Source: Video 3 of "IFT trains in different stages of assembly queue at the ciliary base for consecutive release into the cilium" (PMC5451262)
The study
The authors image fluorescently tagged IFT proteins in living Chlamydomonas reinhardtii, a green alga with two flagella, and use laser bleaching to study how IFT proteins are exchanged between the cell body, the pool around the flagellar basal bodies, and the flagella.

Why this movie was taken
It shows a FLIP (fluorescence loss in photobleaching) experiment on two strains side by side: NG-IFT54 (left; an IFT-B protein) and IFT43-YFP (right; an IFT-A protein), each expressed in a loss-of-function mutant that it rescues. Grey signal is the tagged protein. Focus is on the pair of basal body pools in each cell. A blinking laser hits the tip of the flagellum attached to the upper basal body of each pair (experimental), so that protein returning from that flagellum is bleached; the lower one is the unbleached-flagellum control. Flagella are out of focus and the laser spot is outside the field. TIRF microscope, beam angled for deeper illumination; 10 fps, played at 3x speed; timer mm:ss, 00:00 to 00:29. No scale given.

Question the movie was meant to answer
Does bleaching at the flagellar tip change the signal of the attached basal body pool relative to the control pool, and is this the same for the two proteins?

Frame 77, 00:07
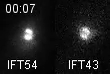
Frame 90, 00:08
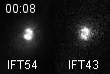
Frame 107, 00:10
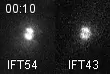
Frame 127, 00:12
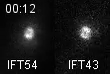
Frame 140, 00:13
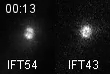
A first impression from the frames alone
IFT-B is lost from the bleached flagellum's own basal body pool; IFT-A is not detectably lost from one side. The frames show the experimental IFT54 pool falling behind its control from about 00:07-00:08 and remaining a dim cap to the end, while the IFT43 patch greys in both halves. Imaging bleaching should act on both pools, so the likeliest reading is that IFT-B returning from the tip re-enters its own basal body pool and mixes little with the partner pool almost touching it. IFT-A may instead disperse, be shared, or be diluted by a larger reserve. One alternative in the tags themselves: YFP is known to enter reversible dark states, so some bleached IFT43-YFP could regain fluorescence on its way back and hide a real return. This answers the movie's question and is therefore not unexpected, but the mechanism behind the difference is open.

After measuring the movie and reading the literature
One transport protein returns to its base; another does not
When returning protein is bleached at the tip of one algal flagellum, the store of IFT54 at that flagellum's base fades to roughly 60% of its neighbour while the IFT43 store fades nearly equally on both sides, in one cell each, which is the result the source paper itself reports and explains.

Tests that could not be run come first: no second tip-bleaching movie exists, neither tag was swapped on the same protein, and this movie holds one cell per protein, with the flagella out of focus.

A flagellum is supplied by trains of IFT proteins that leave a store at its base, travel to the tip and return. A laser bleaches protein at one tip; if it returns to the store below, that store should darken relative to its neighbour.

It does for IFT54, in the one cell shown. The stores start equal (0.98) and end at 0.62. The experimental store keeps 45% of its signal, while the control store and cytoplasm keep 71% and 68%. The relative drop to 0.64 survives every mask tried, 0.57 to 0.77. Early pixels are clipped, so the onset at 7-8 s is not trustworthy; the unclipped part alone still falls by a quarter.

In the one IFT43 cell both stores fade together, a ratio change of 0.95, or 0.86 to 1.01 depending on masks. Artificial one-sided losses in this panel were detected, though underestimated by about a fifth, so a loss as large as IFT54's would have been seen. A loss near 15% might not. From 12 s on this cell's ratio does slip by a tenth, but the pools of an untreated IFT54 cell wander as much.

The generality comes from the paper, where this is the central result. Mean loss in 10 s is about 20% for NG-IFT54 in 20 cells, about 2% for IFT43-YFP in 9 and about 1% for IFT140-sfGFP in 18. NG-IFT54 levels off at 52% and recovers when the laser stops. Bleaching the whole flagellum removes half of the NG-IFT54 store in about 6 s, leaving IFT43 and KAP essentially unaltered. The abstract and Figure 8E give the same interpretation.

The tag rival largely fails on those figures: IFT46 carries YFP and is lost strongly, while IFT140, an IFT-A protein without YFP, is not. Dilution of a small IFT-A return in a larger reserve remains possible; IFT43 trains leaving the bleached side were about 10% dimmer in 8 cells. Cells also vary: some IFT20 cells lost nothing. And IFT27, an IFT-B protein, behaves more like IFT-A, so the wording should be IFT20/46/54 against IFT43/140, not whole complexes.

The observation is confirmed and the reading supported, but both are already published with more cells. Seen here: asymmetry for IFT54, near-symmetry for IFT43. Inferred: the return route, and why the complexes part, which this movie cannot address.

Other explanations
1. Tag effect (YFP dark states hide IFT43 return), about 3%: photoswitching artefacts in FRAP are documented. Against: IFT46-YFP is lost strongly (n = 16) and IFT140-sfGFP hardly (n = 18) in the same assay. This is not the exact tag swap the first reader asked for; IFT43-NG, IFT54-YFP and dark-state recovery were not tested in the source.
2. Larger IFT-A reserve or smaller return (dilution), about 6%: not excluded. IFT43 trains leaving the E pool were about 10% dimmer (n = 8), and my masks allow 0.86-1.01. Against: whole-flagellum bleach left the IFT43 pool essentially unaltered (quoted with KAP as n = 4 and 5). The ratio of pool size to flux was not measured per protein.
3. Imaging bleaching, focus or tilt, or stray bleaching light, about 2%: C and cytoplasm fall alike (71%, 68%) but E to 45%. The spot beam has tails over several micrometres, so some stray light is possible, but it would act on IFT43 and KAP too.
4. Saturation: distorts onset and early size; the unclipped window still shows relative 0.76.
5. Train arrivals and departures, about 1% as the whole cause: Video 6 shows untreated 9 s averages down to 0.83, but it recovers; IFT54 here stays below 0.76 for the last 10 s.

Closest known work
PMC5451262 (opened; the source) is the nearest known paper: identical finding, many cells, same interpretation; nothing is left as new. PMC4015504 (opened; passages): closed, semi-open and open IFT models and trypanosome IFT52 FRAP at the base; same question, different organism and assay, no IFT-A comparison in the passages read. PMC5662288 (opened; passages): single IFT complexes at the Chlamydomonas tip and KAP return by diffusion; tip rather than base. PMC4169462 (opened; passages): photoswitching in FRAP; bears only on the tag rival.

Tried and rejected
Two-Gaussian fit for IFT43 (unstable). 00:07-00:08 as biological onset (clipped display). Video 6 as a precise numerical null (partly saturated, flagella in focus; used to size fluctuations). Videos 2 and 7 as FLIP repeats (they bleach the pool itself). YFP dark states (IFT46-YFP and IFT140-sfGFP contradict). Videos 1, 4, 5 and 8 not opened: no FLIP in their legends. In the first version of this report I said the synthetic losses were recovered closely; they are underestimated by about a fifth.

